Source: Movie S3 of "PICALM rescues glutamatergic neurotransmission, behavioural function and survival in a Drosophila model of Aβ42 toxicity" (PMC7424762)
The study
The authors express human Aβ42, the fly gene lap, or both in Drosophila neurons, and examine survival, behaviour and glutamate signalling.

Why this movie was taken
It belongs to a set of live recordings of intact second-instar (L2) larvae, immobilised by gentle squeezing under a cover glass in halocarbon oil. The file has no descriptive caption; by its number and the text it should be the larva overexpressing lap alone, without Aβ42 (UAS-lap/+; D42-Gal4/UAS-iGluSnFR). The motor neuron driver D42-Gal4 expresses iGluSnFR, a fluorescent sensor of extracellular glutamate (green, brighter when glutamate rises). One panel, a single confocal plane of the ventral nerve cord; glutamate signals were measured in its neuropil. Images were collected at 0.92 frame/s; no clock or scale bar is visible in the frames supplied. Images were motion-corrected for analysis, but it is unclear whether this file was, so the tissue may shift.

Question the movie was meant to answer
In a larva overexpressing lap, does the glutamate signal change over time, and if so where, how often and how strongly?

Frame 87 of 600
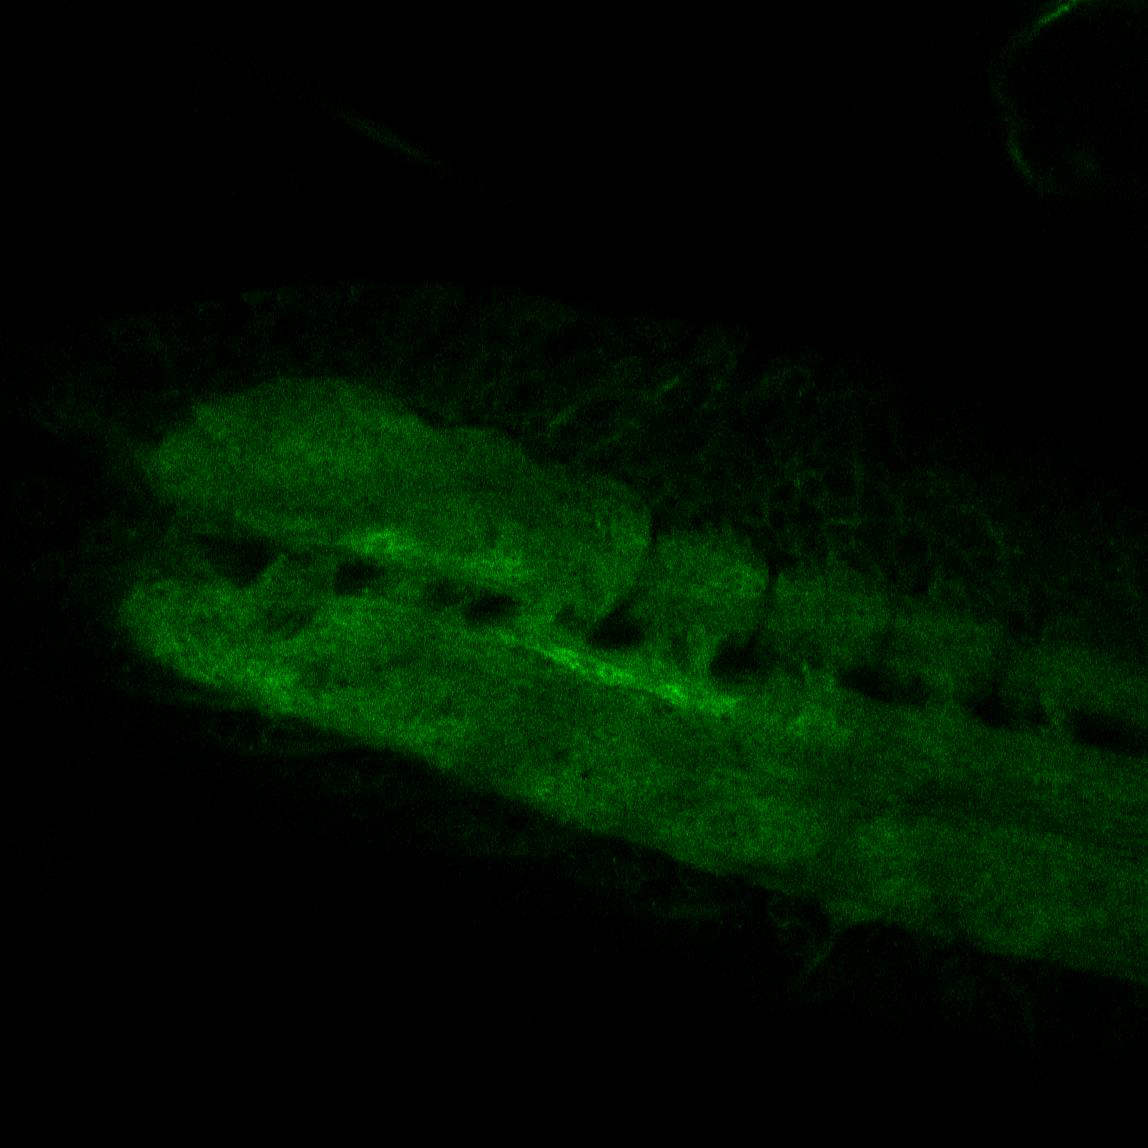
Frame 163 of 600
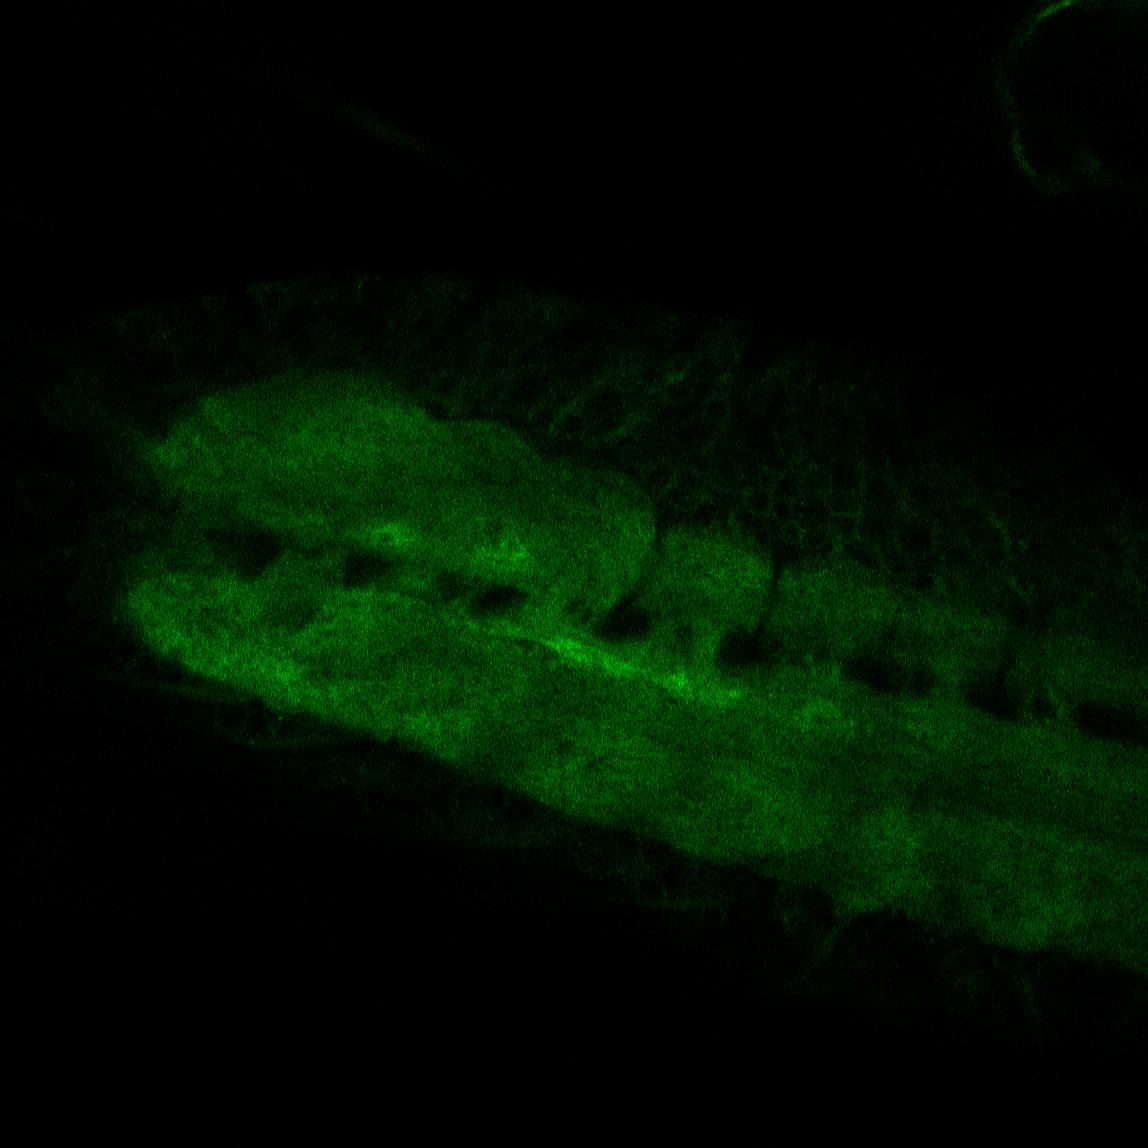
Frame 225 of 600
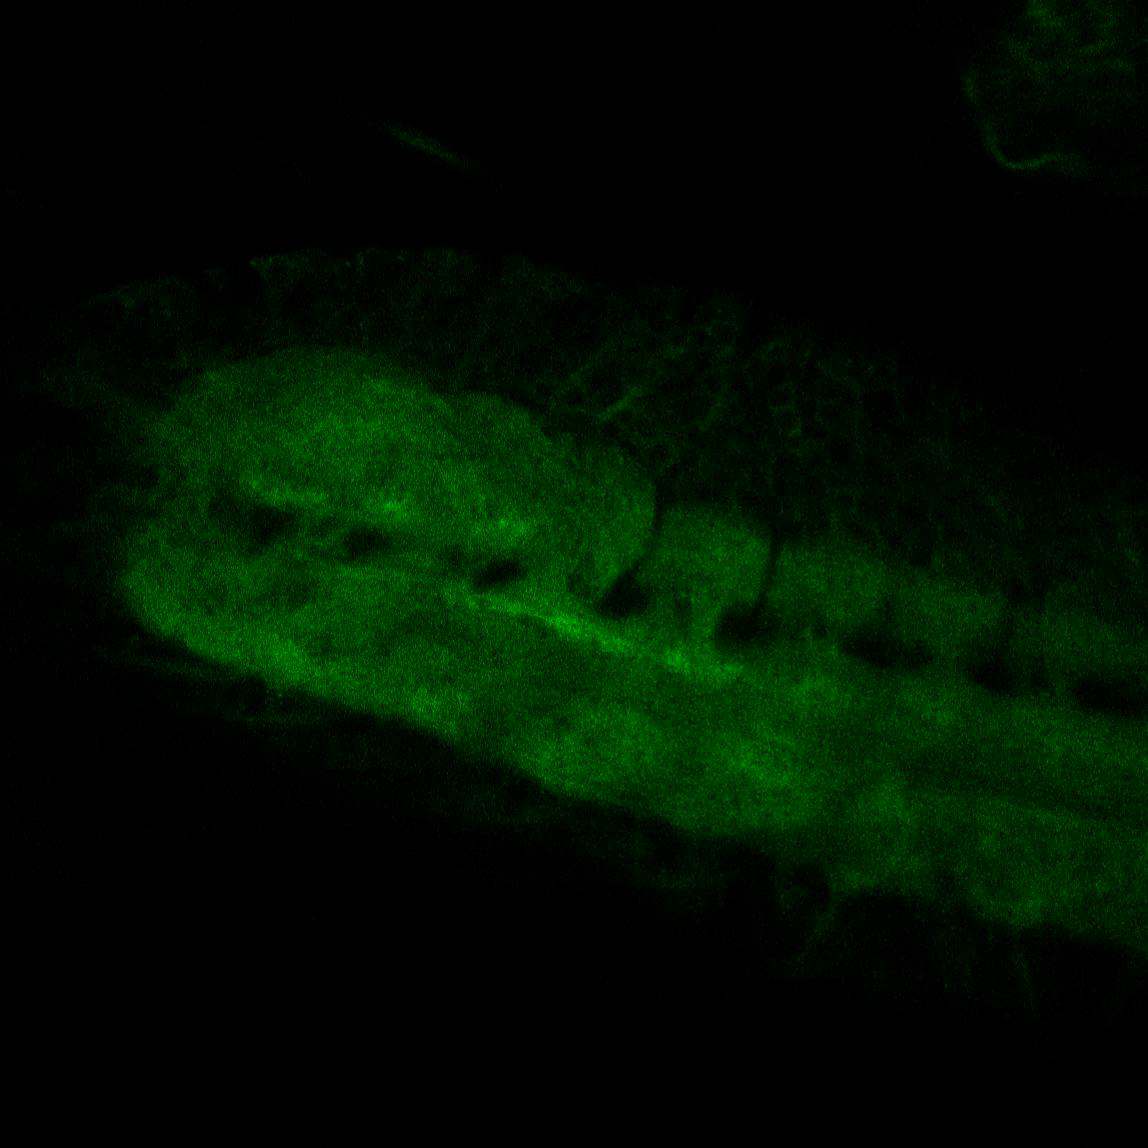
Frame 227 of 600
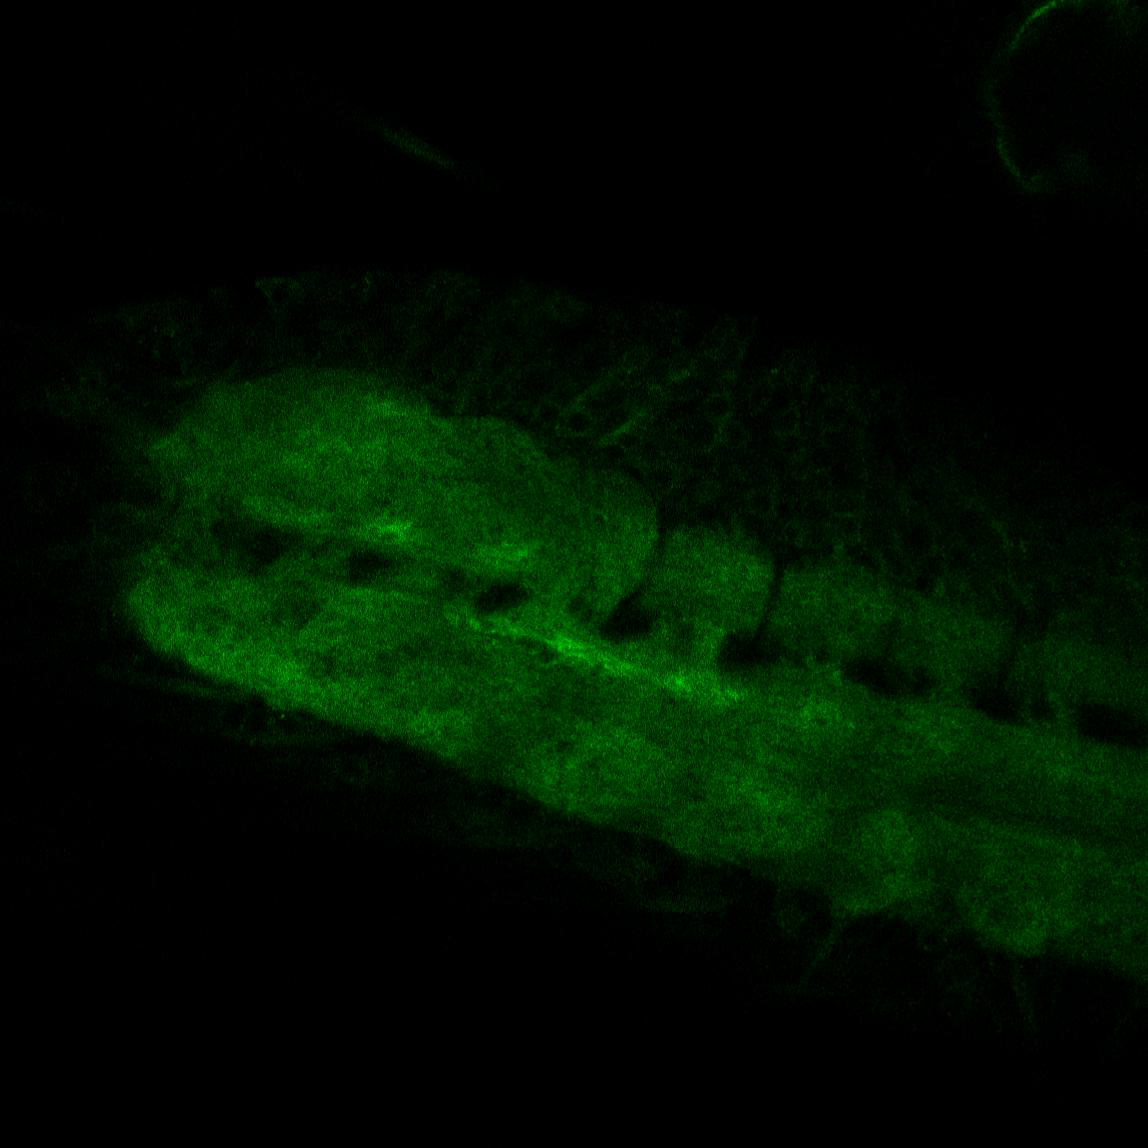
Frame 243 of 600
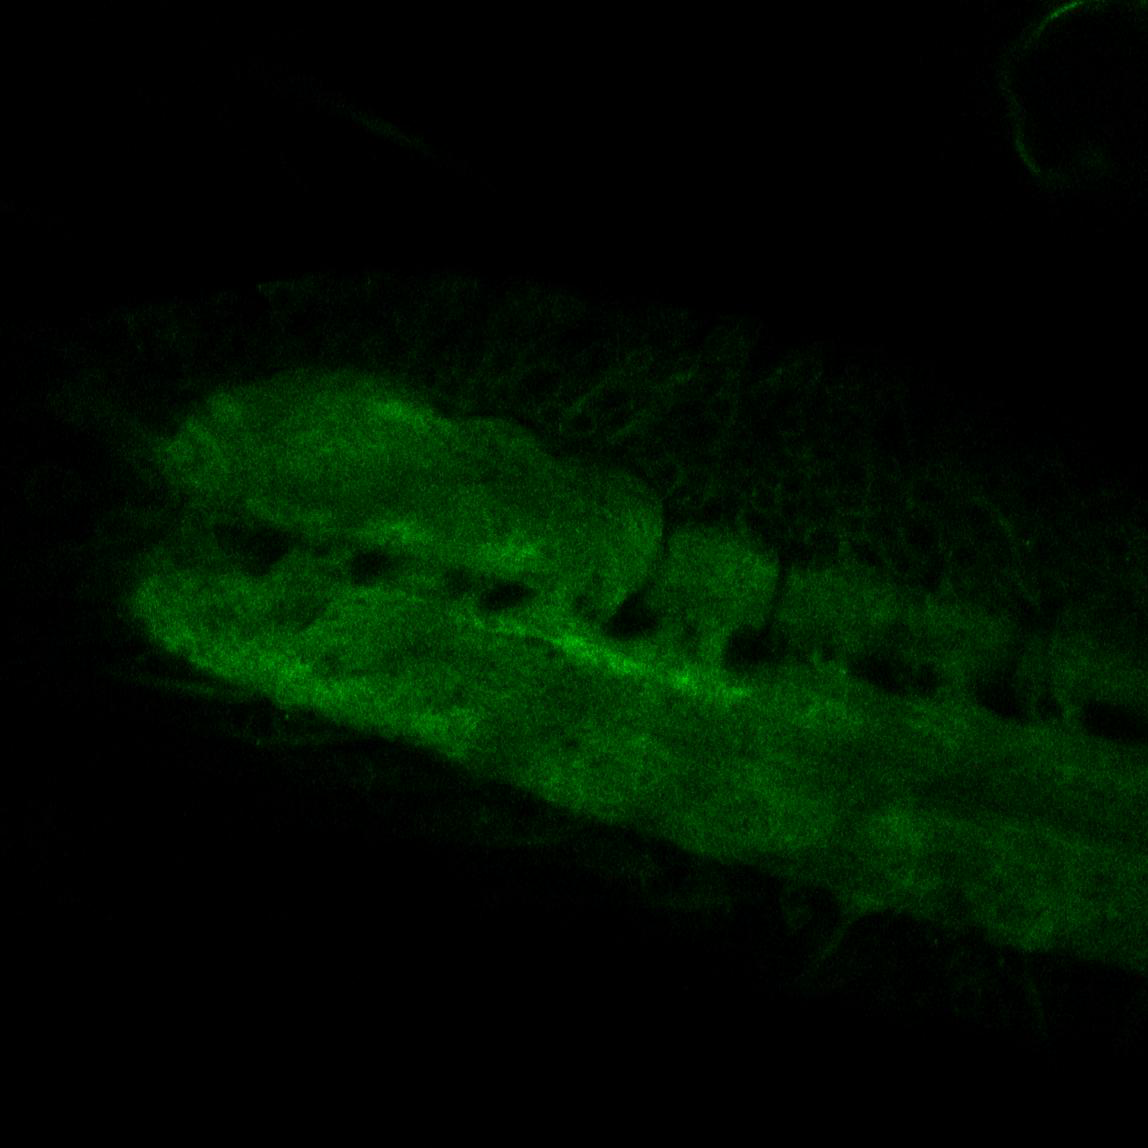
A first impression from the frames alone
Forward glutamate waves stop after the fourth, while posterior bouts continue and become more frequent. By my notes, four bilateral waves ran forward from the tip in the first half (starting near frames 51, 102, 177 and 281). About sixteen posterior bouts followed up to about frame 584, and none became a full wave. Frames 52, 103 and 291-295 show wave stages; frames 376, 445, 462 and 513 show brightening largely limited to the posterior neuropil. In isolated cords some posterior activations lead to no wave (PMC4637366), but a run of about sixteen is long against the roughly one quarter reported there. The bout generator may keep running while coupling to more anterior segments fails. Fatigue, low oxygen under the cover glass, a state change or the genotype could each cause this. The plane also shifted near the transition, though forward lateral neuropil stayed in view.

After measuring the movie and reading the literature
Crawling waves stop while tail bursts continue
In one squeezed fly larva making extra lap, 4 of the first 10 tail-end glutamate signals ran forward along the nerve cord as crawling-type waves, but none of the next 16 did; why is unknown, and the tissue also shifted at the changeover.

What could not be tested comes first. There is one lap-alone larva and one optical plane, and nothing was manipulated, so the cause, the genotype and waves outside the plane are all open. The tissue also shifted lastingly at frames 285-310, during and after the last wave.

A crawling larva drives its muscles with activity that starts at the tail and runs forward. In this larva, 4 of the first 10 posterior glutamate events became such waves, and 0 of the next 16 did. Waves raised the lower mid-cord by 20-34%, 5-7 frames after the tail; later bouts raised it by 10% at most. The upper half agrees for 15 of 16 late bouts. Implanted waves were recovered every time at full size, 89% of the time at three-quarter size, but only 42% at half size. So ordinary waves did stop in this plane, while small ones could have been missed.

The idea of a wave generator that loses its link to the front is less secure. Six stand-alone bouts had already occurred by frame 310. Late bouts resemble them in spatial profile (r=0.93), not the waves (r=0.40), and 20 of 22 bouts lack the wave's delay within the tail. The simpler account is a change in the mixture of two established patterns. Measurements against this are that two bouts (151, 538) have wave-like delays, that late bouts are weaker at the tip and spread slightly less, and that wave 4 faded early. Wave spacing was also lengthening, so the 16 bouts are not independent failures.

The focus rival remains at about one in five. Lower-half texture was kept while most of the upper half changed, and a mid-cord site still brightened at frame 440. That brightening may belong to one partial tailward run; a second candidate was no larger than random frames give. Bouts came faster only between frames 334 and 470.

Among the other movies, 0 of 3 repeat it. In movie 2 the wave share rises, from 4 of 11 to 9 of 14, which argues against a general rundown in this mounting. Movie 1 is nearly silent and movie 4 moves too much.

The paper mentions occasional waves and counts events in one region per cord. Posterior bursts, sequences of them and drug-induced shifts toward them are published for isolated cords. What is left is a single, well-measured example in an intact animal with a glutamate sensor.

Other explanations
1. Focal plane left the wave-active neuropil, about 20%. For: lasting shift coincides with the last wave; upper-half texture changes (early-late correlation 0.73-0.86 at x=60-210, though 0.92-0.97 further forward; early-early 0.96-0.99); late tip signal is weaker. Against: lower-half texture is kept (0.92-0.96) and x=126 can still brighten at frame 440. Cannot be excluded from one plane.
2. Wave generator running but coupling to the front failing (fatigue, low oxygen, squeezing), about 15%. For: wave 4 fades near x=170-190; late bouts spread less; bout 538 looks partly propagated. Against: 6 bouts predate or accompany the change; in movie 2 waves do not decline (4/11 then 9/14). Oxygen was not measured.
3. Chance or slowly lengthening wave spacing (50, 75, 107 frames), about 7%. If the spacing kept growing, only one or two waves were due after 310, so 16 bouts are not 16 independent failures.
4. lap effect, under 3%: one larva; the paper reports no change in event rate (Fig. 2J).
5. Bouts are movement artefact, under 3%: twitches occur near several bouts, but known artefacts (frames 9, 225, 245) are brief and centred elsewhere.

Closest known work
Nearest opened: PMC12088524 (passages), isolated cords, calcium: posterior bursts without waves, occurring at programme switches, within bouts or before quiescence, and sequences of several posterior bursts. Also PMC9018013 (passages): posterior bursts in A8-A5 defined; high oxotremorine raises them and lowers forward waves. Same: bursts without waves and shifts in their ratio. PMC4637366 (passages): 23 +/- 24% of posterior activity is not followed by a wave, a wide spread that weakens the first reader's benchmark. PMC10409504 (passages) treats the posterior synchronous burst as its own motor state. PMC4918770 (passages): explants make waves for up to an hour. Left as new: only the setting (intact squeezed larva, glutamate sensor) and a spontaneous run of 16 bursts over about five minutes, not found in the passages read. The source's ref 50 was not found in my searches.

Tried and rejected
My earlier claim of two tailward runs (365 and 445) did not survive a comparison with random frames; only 445 stands out, weakly. 'Bouts start together' was narrowed to 20 of 22. 'More frequent' was narrowed to frames 334-470. Duplicate frames: none. Upper-half strip at x=110-150 is dominated by edge and registration steps and was not used. Local-flow maps agree on the lower half but warp the upper edge. Frame 440 as a delayed forward wave: order runs tailward. Defecation programme as the source of bouts: PMC4244571 found, not opened; untested. Movie 4: unusable.

